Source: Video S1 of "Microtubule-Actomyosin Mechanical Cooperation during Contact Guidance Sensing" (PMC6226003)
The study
The authors print dense parallel lines of type I collagen on polyacrylamide gels of different stiffness, let invasive human breast carcinoma cells (MDA-MB-231) settle on them, and study how substrate stiffness and the cytoskeleton affect cell shape and alignment to the lines.

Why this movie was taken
It appears to be the untreated or control live recording on the compliant gel (2.3 kPa); the stiffness is not printed in the frames. Two side-by-side panels appear to show the same field. Left: greyscale view in which the vertical nanolines are visible, imaging mode not stated. Right: greyscale view of the cells, apparently transmitted light. No coloured markers. The printed clock (hours:min:sec) runs from 00:00:00 to 00:59:56 over 32 frames, about 2 min apart if evenly spaced. Scale bar 50 µm.

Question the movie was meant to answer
How do the shape, spreading and orientation of the cells relative to the lines behave during the first hour on this substrate?

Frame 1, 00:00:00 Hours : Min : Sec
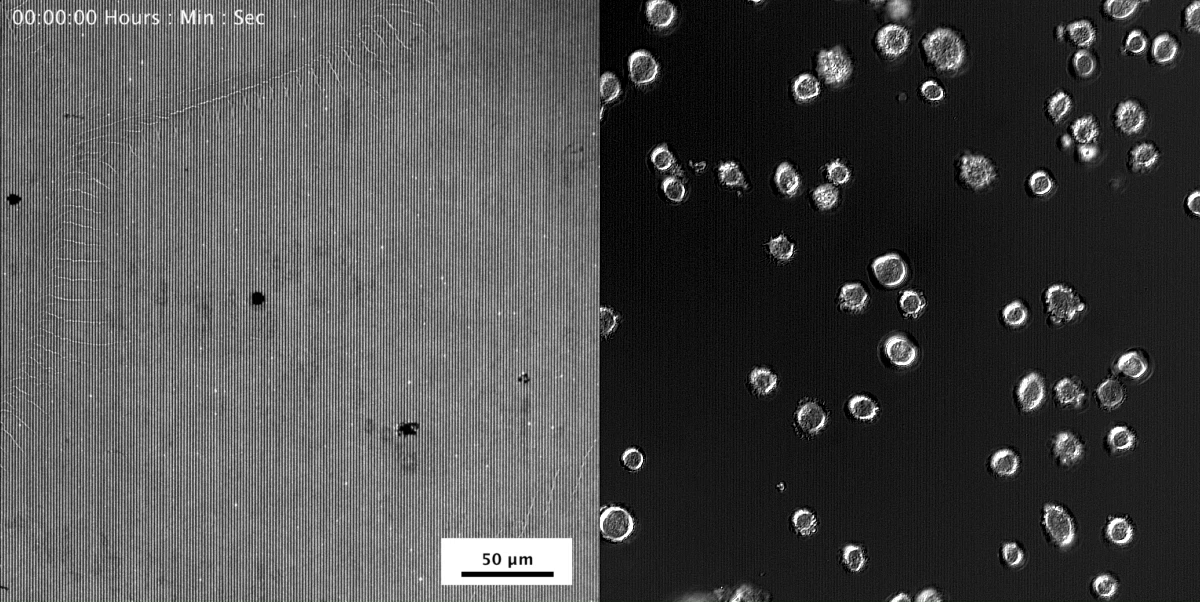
These MDA-MB-231 breast carcinoma cells have only just settled and are still close to their suspended form: nearly all are round, about 12 to 20 µm across, mostly single or in pairs, and none is drawn out along the collagen lines. The cortex, an actin-myosin shell under tension, probably still sets their shape. Many cells carry a fringe of short spikes or small blebs, while others are smooth-edged. The spiky ones may already be probing the surface, but these protrusions point all around the cell, so they show no guidance yet. A few cells are slightly oval, which alone is not alignment.

The substrate is the other half of the system: closely spaced parallel type I collagen lines on a soft gel, continuous apart from a few creases and gaps. In other work, such cells bind collagen through integrins such as α2β1, Arp2/3-driven actin pushes the edge outward, and adhesions linked to actomyosin pull on the matrix. Because the lines offer ligand in one direction, adhesions can lengthen and persist along them. A compliant gel gives way under the pull, which should limit adhesion growth and tension. The hour ahead tests whether these cells can still spread, elongate and align here.

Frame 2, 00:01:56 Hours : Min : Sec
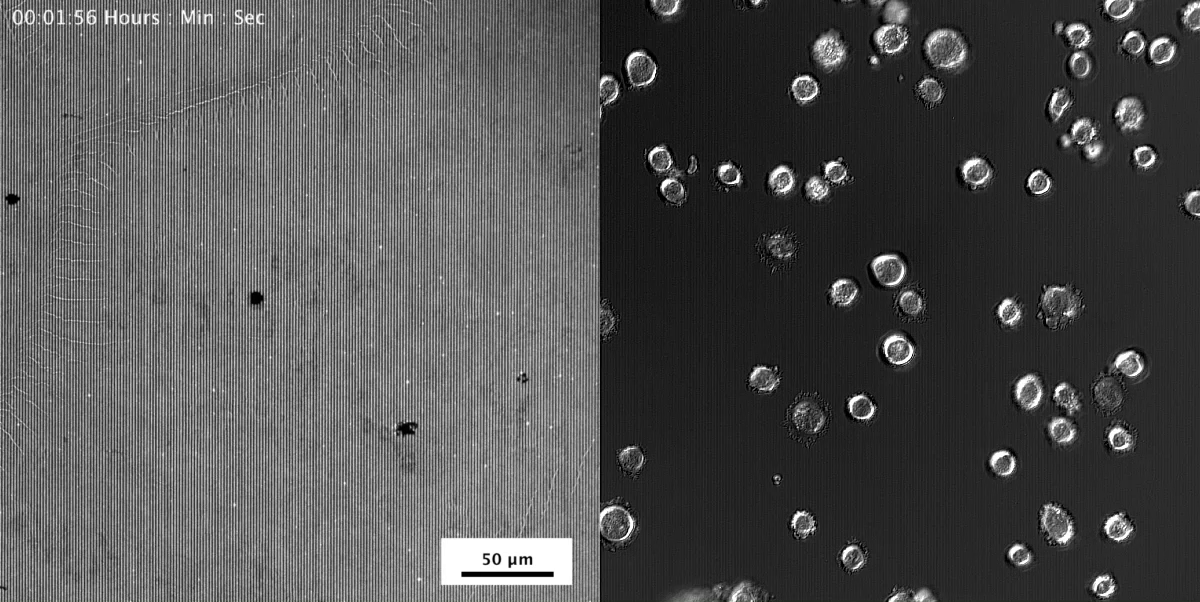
The first cells are switching from round to spreading, and they do so individually. The isolated central cell, which already carried a short fringe, dims its rim and widens with that fringe from about 20 by 24 to 26 by 31 µm, so its edge advances roughly 2 µm/min. A smaller isolated cell nearby and one beside the largest round cell of the central group have also lost their bright rims and gained ragged fringes. Fading of the rim suggests that the body is flattening, though focus contributes to contrast. That pace fits actin polymerisation pushing out thin protrusions once integrins have engaged collagen, rather than passive settling.

The central cell gains nearly the same length along the lines as across them, and the other fringes surround their cells, so early spreading is close to isotropic. Beside two of these cells the lines shift inward by only 0.1 to 0.2 µm, a first hint of pulling that needs to persist. Most neighbours remain round and bright-rimmed, probably because they made contact later or have fewer adhesions. Spikiness alone does not predict spreading: one large, rough-surfaced cell now looks smooth and rounded, through bleb retraction or a change in its height.

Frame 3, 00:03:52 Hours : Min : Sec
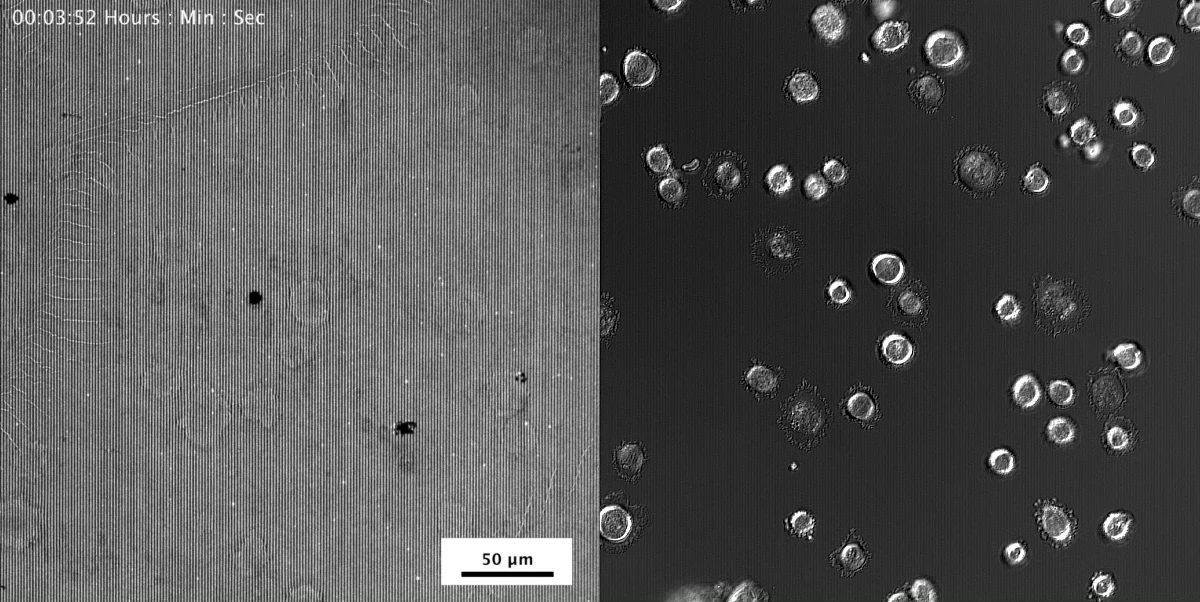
Spreading is now recruiting more cells, and it can start abruptly. The well-separated cell in the upper right half of the field was round and bright-rimmed at about 17 µm. It is now a flattened body within a ragged fringe nearly 29 µm across, so its edge advanced about 3 µm/min all the way round. The large, lobed cell below it has lost its lobes and grown from about 25 to over 30 µm. Such speed fits actin-driven protrusion drawing on stored membrane, perhaps surface folds or blebs.

Spreading cells already pull while they push. The collagen lines beside the early spreaders are drawn toward each cell from both sides by about 0.2 to 0.4 µm, while lines beside several still-round neighbours hardly move. Adhesions must therefore transmit inward force to the gel this early; in fibroblasts fast spreading generates little traction (PMC2581916), so a soft gel may be revealing modest forces. Only displacement across the lines can be read here.

Some wider fringes, including the central cell's (about 26 by 36 µm), are slightly longer along the lines, a possible first bias. Others remain circular, and many neighbours stay round, so spreading remains asynchronous.

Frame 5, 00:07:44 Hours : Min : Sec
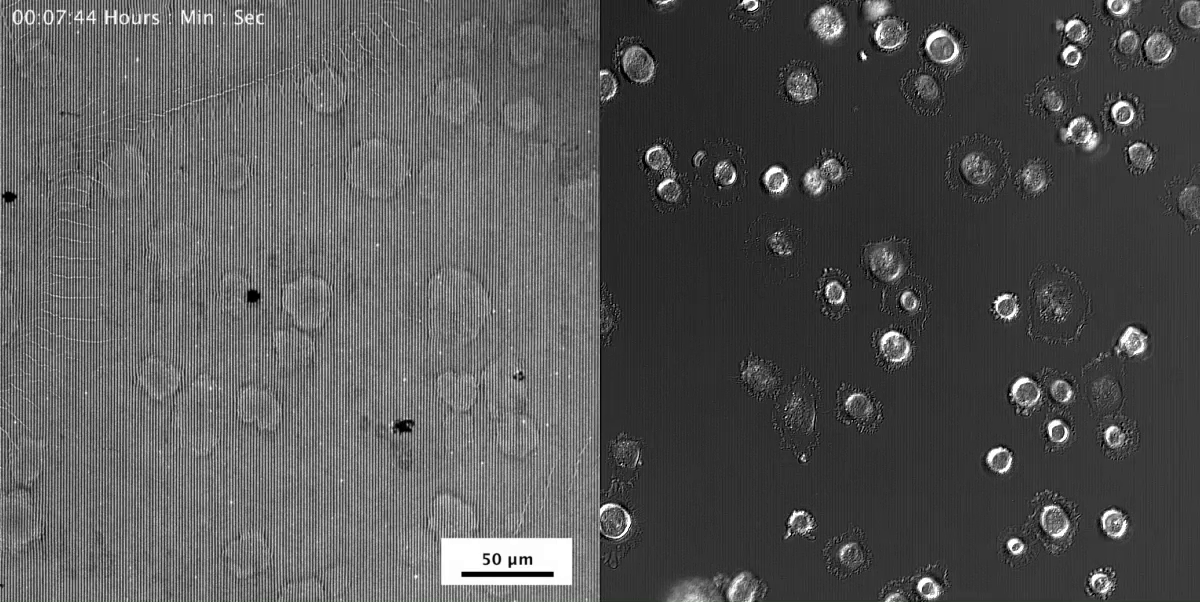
Guidance is now emerging in the earliest spreaders: their edges advance farther along the collagen than across it. The large, formerly lobed cell grows from about 31 by 33 to 35 by 43 µm, each end advancing roughly 1.3 µm/min against 0.5 µm/min at its sides, and one flank straightens parallel to the lines. The isolated central cell goes further, narrowing to about 23 µm while stretching to nearly 50 µm with a tapered tip. Probably, protrusions along a line keep finding ligand for integrins, while those crossing gaps stabilise less often.

Inward pulling has become general. Lines at the sides of most spread cells are drawn in by 0.3 to 0.6 µm, and the shift fades within about 10 µm outside the margin, as expected for a gel under traction. The cells therefore grip sideways across several lines even as they lengthen along them, and the central cell's narrowing suggests that this side grip can already slip.

Alignment is not automatic: the upper-right spreader has grown to about 33 µm but stays nearly circular. Meanwhile, the largest round cell in the central group has lost its rim and put out an angular fringe, and several bright-rimmed neighbours now carry new fringes.

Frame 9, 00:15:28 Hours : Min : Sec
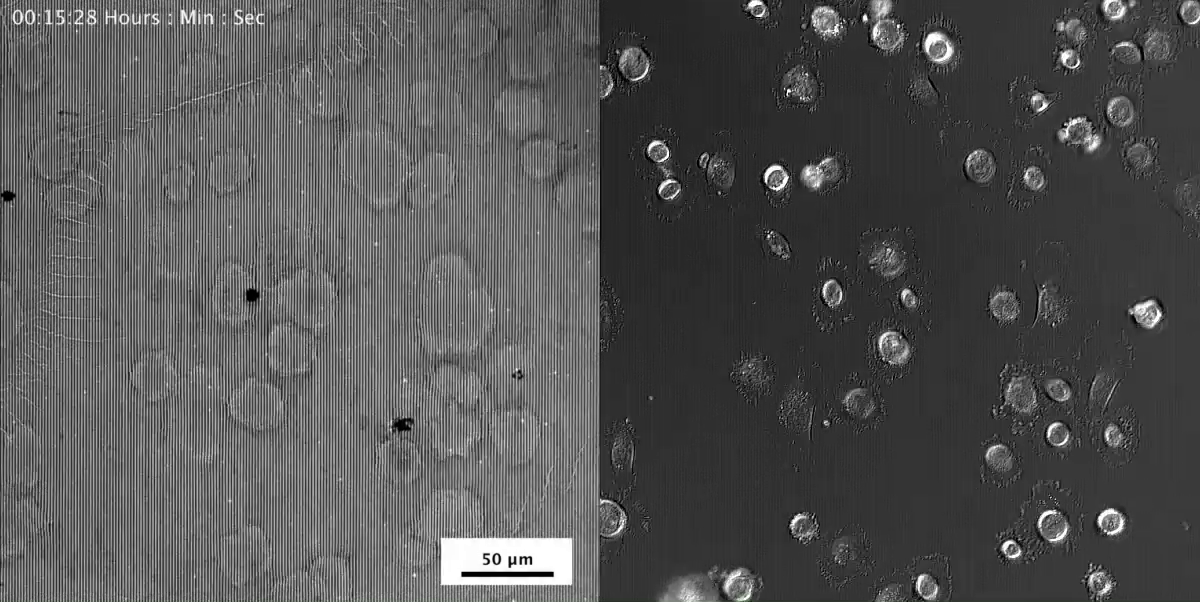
Guidance is consolidating: the thin spreading margins now lengthen along the collagen while most cell bodies lag behind. The large, formerly lobed cell reaches roughly 57 by 39 µm, each end advancing nearly 1 µm/min and its sides much less. The upper-right spreader's margin is now about 46 by 38 µm, yet its central body remains round. Contact with the lines therefore seems to steer the margin first.

Contraction is joining protrusion. The large cell's left flank turns from ragged to smooth and slightly concave, and the lines are drawn in by about 0.4 to 0.6 µm near its two ends but hardly at its middle. That pattern fits an edge held taut between end anchorages, probably by actomyosin, though a neighbour may add to the pull at the lower end. An early spreader near the central group shows the opposite step: its wide fringe withdraws, it narrows to a short oblique spindle, and the lines it had drawn in by over 0.4 µm relax by more than half. Letting go sideways may thus be how a round cell becomes long.

Recruitment continues: the spiky neighbour of the large cell has lost its rim and flattened, and a cell at the field's left edge gains a straight-sided, elongated body. Other cells stay round, so alignment remains partial. One compact cell loses its tail while shifting about 17 µm, possibly by releasing an attachment.

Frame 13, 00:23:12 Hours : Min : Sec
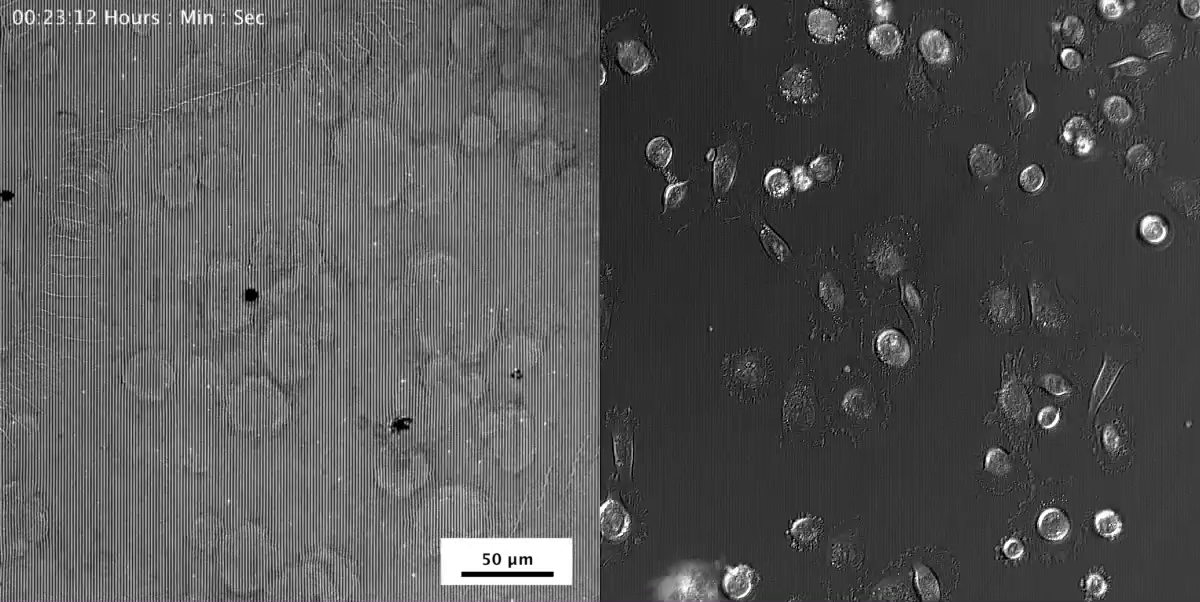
Polarisation now reaches the cell bodies, but it does not always follow the collagen. The small oval cell in the central group becomes a spindle along the lines, its smooth concave flank appearing by 00:21:16 and lengthening to about 30 µm. The lower cell of the upper-left pair is still round at 00:21:16 and pointed two minutes later. That abruptness fits margins already attached being pulled taut, probably by actomyosin, more than slow outgrowth.

Other axes are oblique or even transverse. The wedge-shaped cell below the large spreader develops straight flanks, a fan-like front and a narrow tail, tilted from the lines by about 24°, and a cell near the upper right stretches almost across them. Soft adhesions or neighbours might weaken guidance there.

The large spreader's taut flank persists, and the lines are still drawn in near both its ends, though somewhat less than earlier in this interval, so its anchorages hold but may be easing. A compact cell at the right travels about 45 µm, roughly 6 µm/min, while rounding up, more consistent with weak attachment and drift than crawling. Many cells remain rounded.

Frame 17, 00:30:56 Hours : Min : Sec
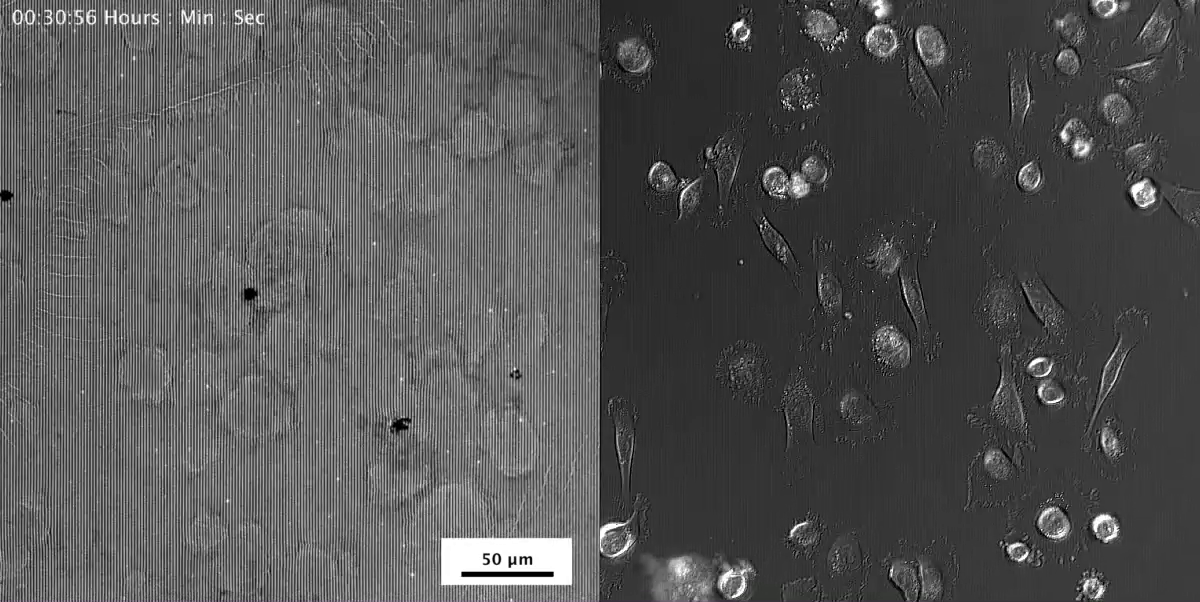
Contraction now seems to be turning broad, flattened cells into bipolar or bottle-shaped ones. The spiky cell below the large spreader had several parallel protrusions along the collagen; from 00:25:08 to 00:29:00 these give way to a single neck, and by 00:30:56 it is bounded by smooth concave flanks. Such focusing probably reflects actomyosin pulling in the margin between a few retained adhesions.

The wedge-shaped cell lengthens from about 55 to 70 µm, including its fan, yet its flanks keep a tilt near 24°, so extension alone does not correct an oblique axis. The central group's spindle reaches about 43 µm along the lines.

The large spreader turns away from them. As the lower end of its taut flank swings inward, the lines there, drawn in by nearly 0.5 µm at 00:23:12, return almost to rest by 00:29:00, so that anchorage lets go while the upper one still pulls. The release leaves a narrow body nearly 30° off the lines: losing one end of a side anchorage can rotate a cell off the collagen. Its small oval neighbour also loses its pointed ends and rounds up, showing that early polarity remains reversible. Several other cells stay round.

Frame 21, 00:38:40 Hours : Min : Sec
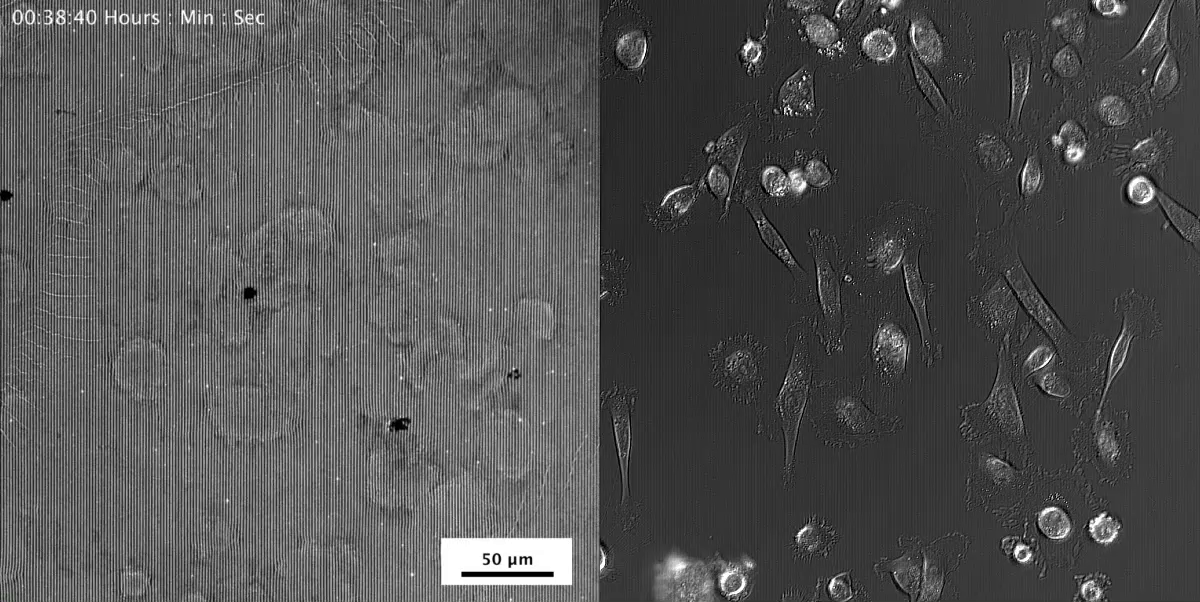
Line-guided polarity is now spreading to more flattened cells, as broad margins resolve into spindles. The isolated central cell, followed since the start and now lying between a circular spreader and a fan-shaped one, shows the sequence. Its two nearly parallel flanks converge into a neck by 00:34:48, then its opposite end tapers, and its length including fringes grows from about 60 to 85 µm. Contraction between retained end adhesions, coupled to protrusion along the collagen, would explain simultaneous narrowing and lengthening.

Misaligned axes meet different fates. The nearly transverse cell near the upper right shortens abruptly and turns toward the lines by 00:34:48, probably through adhesion release. The wedge-shaped cell's tilt eases only to about 20°. The large spreader extends to about 55 µm while remaining roughly 35° off, and lines beside its lower end are drawn toward it by about 0.7 µm, more than beside the early spreaders. Strong pulling on a side anchorage can thus hold a cell off-axis, so elongation and alignment are separable.

Polarity also reverses: in the upper-left pair, the pointed cell becomes oval while its round partner turns pointed. The circular spreader beside the central cell remains unpolarised at about 30 µm across.

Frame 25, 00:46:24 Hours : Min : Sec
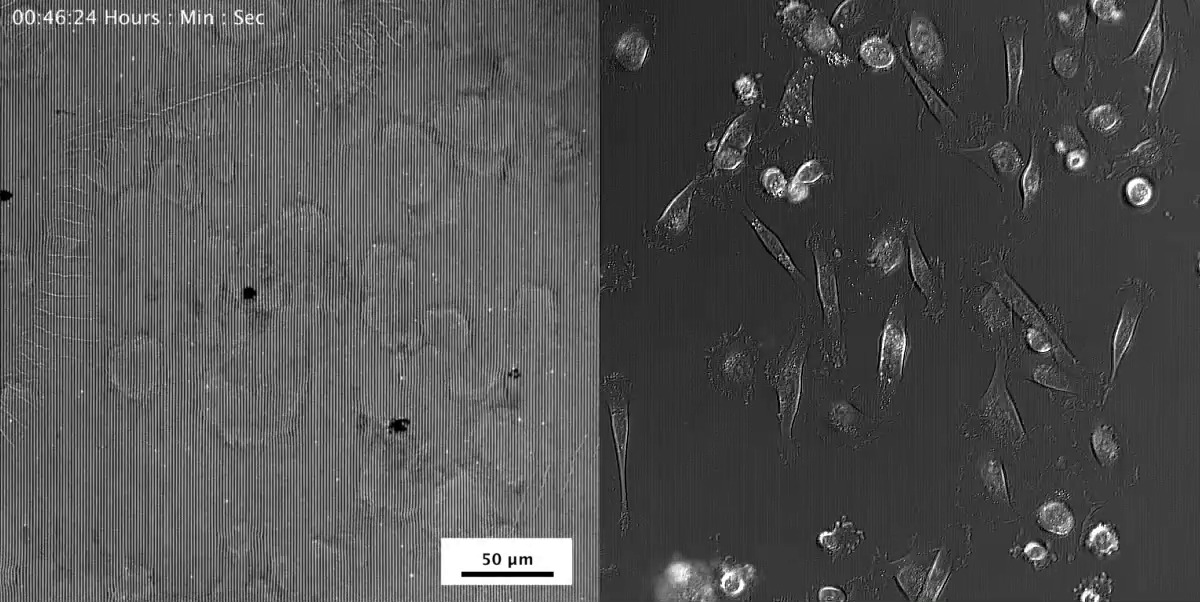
Rapid release of cell ends is now competing with elongation, so guided polarity is being remodelled rather than simply accumulating. The spindle beside the central fringed cell drops from about 55 to 35 µm between 00:40:36 and 00:42:32, then partly lengthens again. The roughly 85 µm cell pulls in its tail by about 20 µm before 00:40:36. Retraction near 10 µm/min suggests adhesion failure under stored actomyosin tension, so the end adhesions I proposed as retained were only temporary.

Below the central fringed cell, a broad granular oval does the opposite: it narrows gradually and tapers at both ends, growing from about 35 to 55 µm along the collagen. Elsewhere contraction polarises cells off-axis: a rounded, fringed cell in the upper right gains a taut arm almost across the lines by 00:42:32, probably where one side anchorage survived as the rest of that margin withdrew. The left cell of the upper-left cluster becomes an oblique spindle, while some fringed cells stay round.

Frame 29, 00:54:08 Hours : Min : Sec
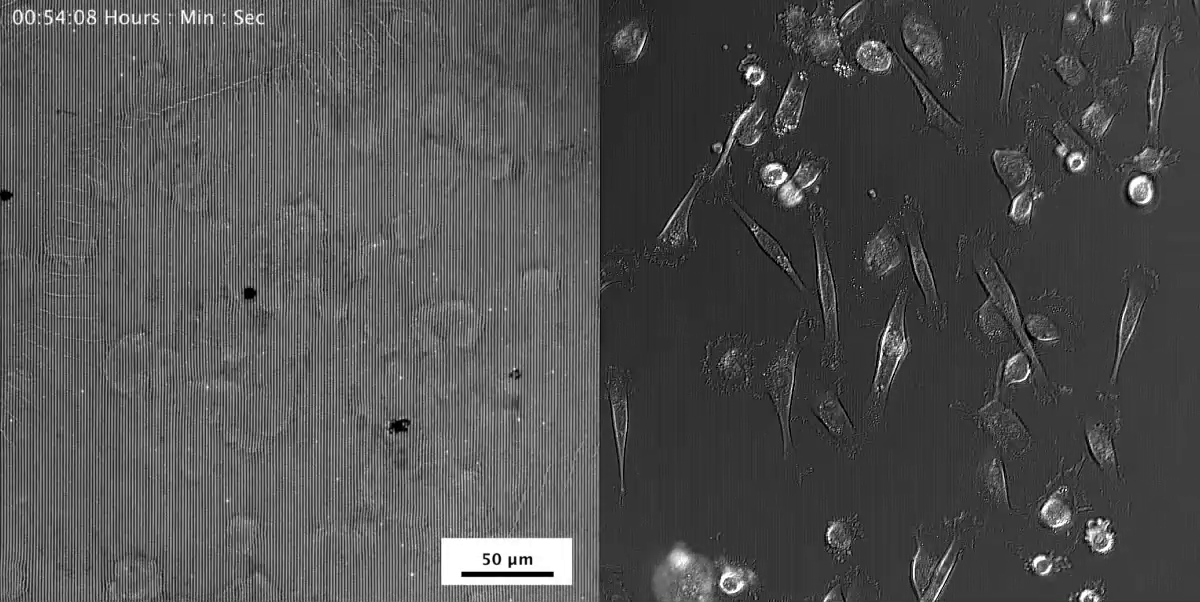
Release of end and side anchorages is now remodelling misaligned and aligned cells alike, while several line-guided spindles lengthen. The upper-right cell's nearly transverse arm fades by 00:50:16, its remaining oblique margin collapses after 00:52:12, and the cell ends compact. Lines just above it, drawn in by about 0.4 µm until 00:52:12, return to rest within the same two minutes, so the collapse coincides with loss of load on the gel. The side anchorage I proposed was therefore loaded but short-lived, perhaps because an adhesion spanning gaps bears tension poorly.

Between 00:52:12 and 00:54:08 the large spreader narrows and its tilt drops from about 40° to under 30°. The lines beside its lower end, drawn toward it by about 0.6 µm, recoil almost completely in that step. This supports actomyosin pulling the body straight after a side adhesion fails. By contrast, the spindle left of the central fringed cell lengthens steadily from about 75 to 85 µm, fringes included, along the lines.

Aligned shapes are lost too: the compacted cell's spindle-shaped neighbour rounds up, and the bottle-shaped cell below the large spreader loses its neck, while the wedge-shaped cell stays a spindle about 16° off the lines. Oblique spindles toward the upper left persist, and the central fringed cell remains unpolarised, so guidance is still partial.

